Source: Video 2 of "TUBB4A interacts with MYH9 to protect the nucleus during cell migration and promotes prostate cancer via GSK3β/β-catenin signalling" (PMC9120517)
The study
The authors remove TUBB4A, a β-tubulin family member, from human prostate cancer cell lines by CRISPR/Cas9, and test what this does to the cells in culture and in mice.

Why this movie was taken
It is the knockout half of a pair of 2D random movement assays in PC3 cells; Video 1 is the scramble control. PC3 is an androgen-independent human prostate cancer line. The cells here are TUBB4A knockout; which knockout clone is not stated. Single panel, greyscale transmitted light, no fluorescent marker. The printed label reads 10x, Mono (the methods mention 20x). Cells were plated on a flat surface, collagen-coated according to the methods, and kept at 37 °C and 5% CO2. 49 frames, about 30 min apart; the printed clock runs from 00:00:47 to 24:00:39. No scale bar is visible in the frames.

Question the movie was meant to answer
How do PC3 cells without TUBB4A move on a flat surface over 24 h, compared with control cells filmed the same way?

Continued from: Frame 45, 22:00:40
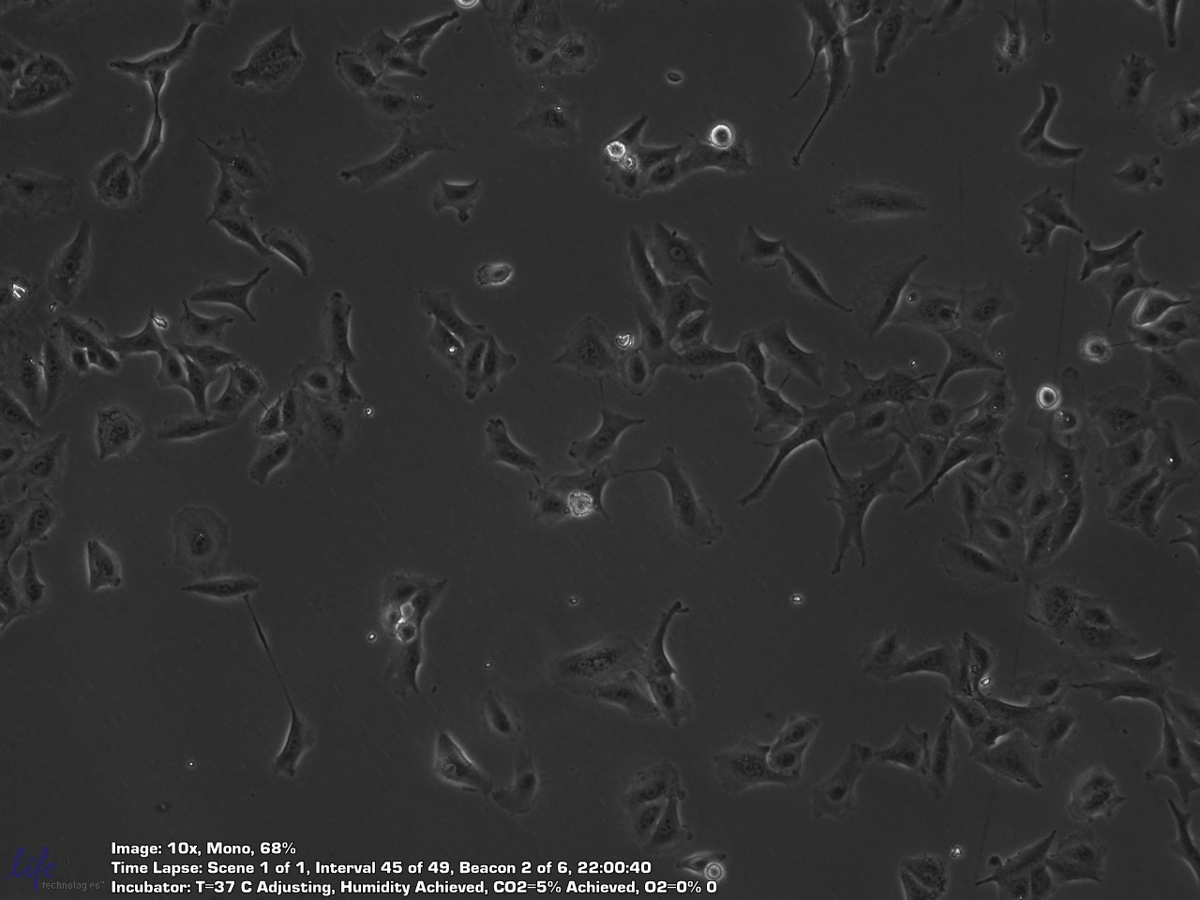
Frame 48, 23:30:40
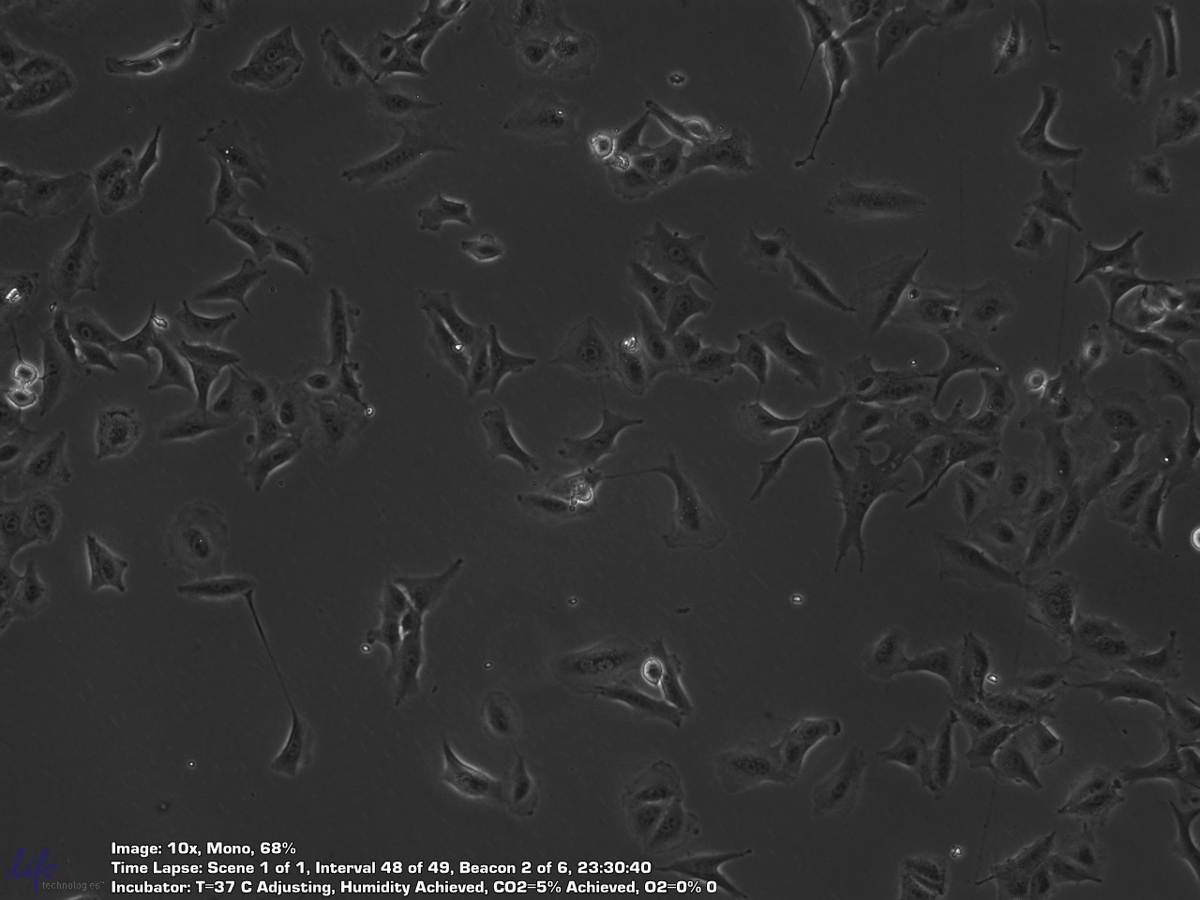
The knockout cells are still dividing near the end of the day, and the top cell's suspected mitosis is confirmed. It was a pair by 22:30, and by 23:30 one daughter had become a slender spindle arching to the other end of its cluster, so respreading also rebuilt a contact. A far-left cell went from spread to sphere by 23:00 and pair by 23:30. In the lower centre, an upright cell lost its long process between 23:00 and 23:30 and is now a sphere, probably entering mitosis.

The upper-left slender daughters held their link through 22:30 but had separated by 23:00, each shortening away, as expected if tension recoiled them. The long-tailed pair's renewed contact holds, and the upper daughter has begun to extend down the thread.

The small rounded cell flickers between round and angular as it reaches the fan-shaped cell, again fitting crawling on weak adhesions. The cell with the broad lobe keeps its rear tether and barely advances.

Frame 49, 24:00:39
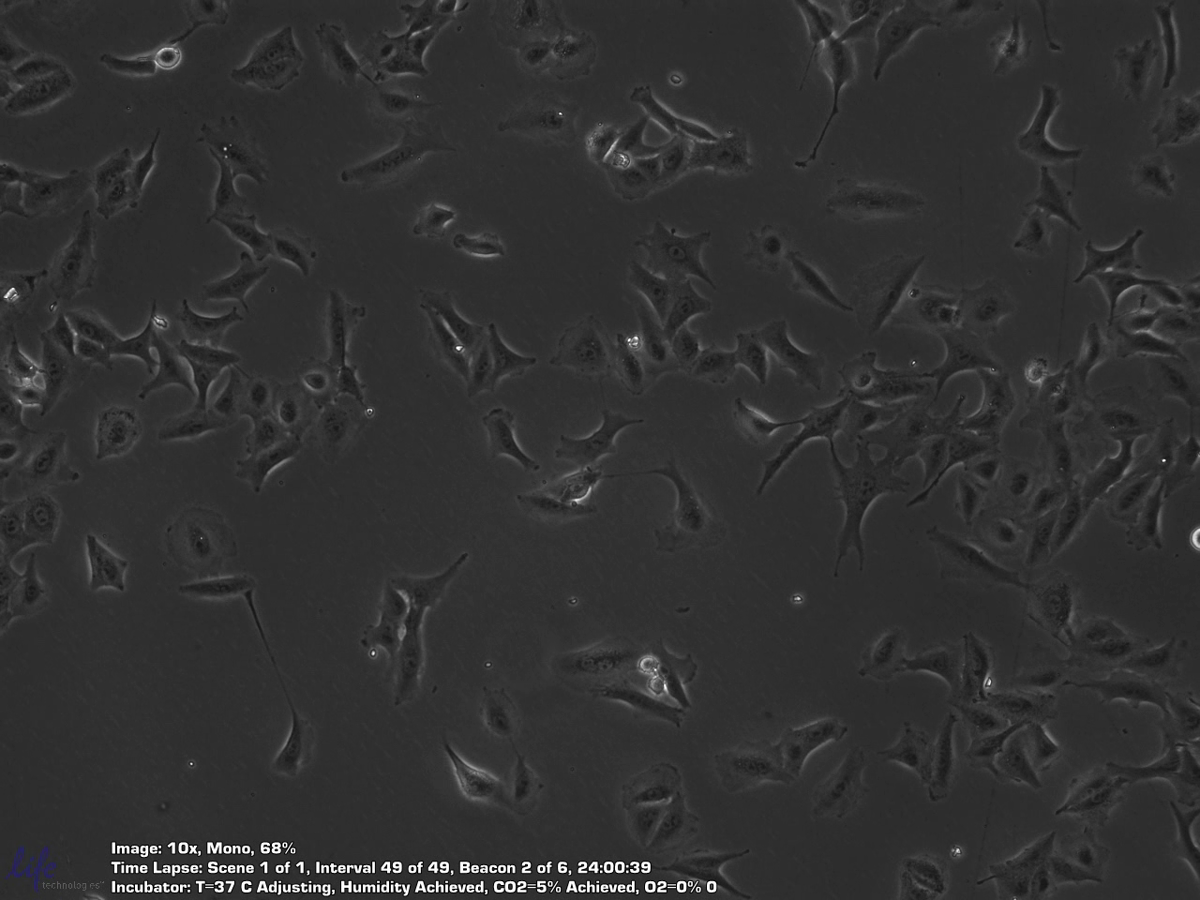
The knockout cells end the day still cycling. The lower-centre sphere is now two rounded bodies, confirming that its lost long process was mitotic retraction. The far-left pair has flattened, as has the last rounded daughter in the upper central group, so adhesion again returns quickly after division. At upper left, one of two elongated neighbours has become a sphere, probably entering mitosis.

Migration stays limited. The cell with the broad lobe bends and spreads its thin front toward the opposite lower side, but its rear tether holds, so its front is reorienting with little travel. The formerly rounded small cell has lengthened beside the fan-shaped cell, which drew in its corners, so its adhesion can recover after a journey of about four rounded-cell widths since 18:00. The long-tailed pair stays in contact.

Over 24 hours these PC3 cells divided repeatedly, protruded and released tethers without TUBB4A, presumably using other β-tubulins. Most changed shape more than position: image patches followed for six hours typically ended about a quarter of a rounded-cell width from their start. Much of the larger displacement came from daughters separating, so a fair comparison of motility with control cells must set division aside.

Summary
Crawling cells combine actin-driven protrusion, integrin grip and myosin contraction, with microtubules helping to set polarity and turn over adhesions. These PC3 cells do this without TUBB4A, presumably using other β-tubulins. They were already spread at 00:00, and division dominated the day: spread cells withdrew, rounded, split and flattened again, often within one to two hours. The giant multi-armed cell barely travelled, rounded by 09:00 and very probably divided by 10:30. Much of the early displacement was sisters separating, as near the top from 04:30 to 06:00. Between divisions, cells mostly reshaped around persistent anchors. Some truly moved: the long-tailed cell's lower daughter crawled about three to four rounded-cell widths from 07:30 to 14:00, trailing a tail; a fan-shaped cell left its neighbour from 17:00 to 20:30; a small, weakly attached cell travelled about four widths after 18:00. One cell in the central cluster blebbed from 15:30 and probably died. By 24:00 the population was visibly denser, especially on the right, with cells covering roughly 40% more area. Proliferation probably explains much of this, though cells could also have entered from outside the field.

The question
Partly. Without TUBB4A, these cells still polarise, protrude, release their rears and crawl, but most change shape more than position over 24 h. The giant cell's arms (00:00–08:00) and the broad-lobed cell's unreleased rear (20:00–24:00) show extension yielding little travel; the fan-shaped cell shows that a single front with rear release remains possible. In control Video 1, filmed the same way, cells move somewhat more. Automatically followed image patches ended a median of about 9 pixels from their start after 6 h, against 7 in the knockout, and about 15% against 8% moved farther than a rounded-cell width. Texture maps also kept their pattern longer in the knockout. The direction fits modestly reduced movement after TUBB4A loss, but this is one field per genotype, patches were lost more often in the control, and division-driven displacement was not fully removed. No scale bar is visible, so speed in micrometres cannot be given.

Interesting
First, retained anchors may guide daughters. The long-tailed cell's knob (04:30–07:30), the upper-left knob (15:30–17:00) and the upper-left fibres (20:00–22:00) were reoccupied after division. In other cultured cells, retraction fibres guide daughters back into the mother's footprint (PMC7614879). I am fairly confident of the pattern, less of the mechanism. Image active β1-integrin and actin, and cut fibres by laser during mitosis.

Second, one far-left cell may have failed cytokinesis. It was a sphere at 05:00, two-lobed at 05:30, then one oval with two dark centres at 06:00, and it still looked like a single cell at 24:00. Furrow regression would matter for tubulin loss, but tightly pressed sisters could look alike. It is a single case of moderate confidence. Label membranes and DNA, and count binucleate cells in knockout, control and rescued cells. The long-tailed pair's thread is weaker evidence: it broke by 11:00 and was re-contacted by 12:00, so it was not a lasting cytokinetic bridge, and control sisters also stretch fine threads.

Third, some mitoses were slow. Six knockout cells stayed smooth, undivided spheres for at least 90 minutes, one for about two hours, before splitting; the same search found none that long in the control field, where rounded cells usually split within an hour. Slower spindle assembly is one explanation, chance or unequal culture conditions another. The delay in these cells is clear, a knockout effect unproven. Film H2B and tubulin every few minutes in knockout, control and re-expressing cells.

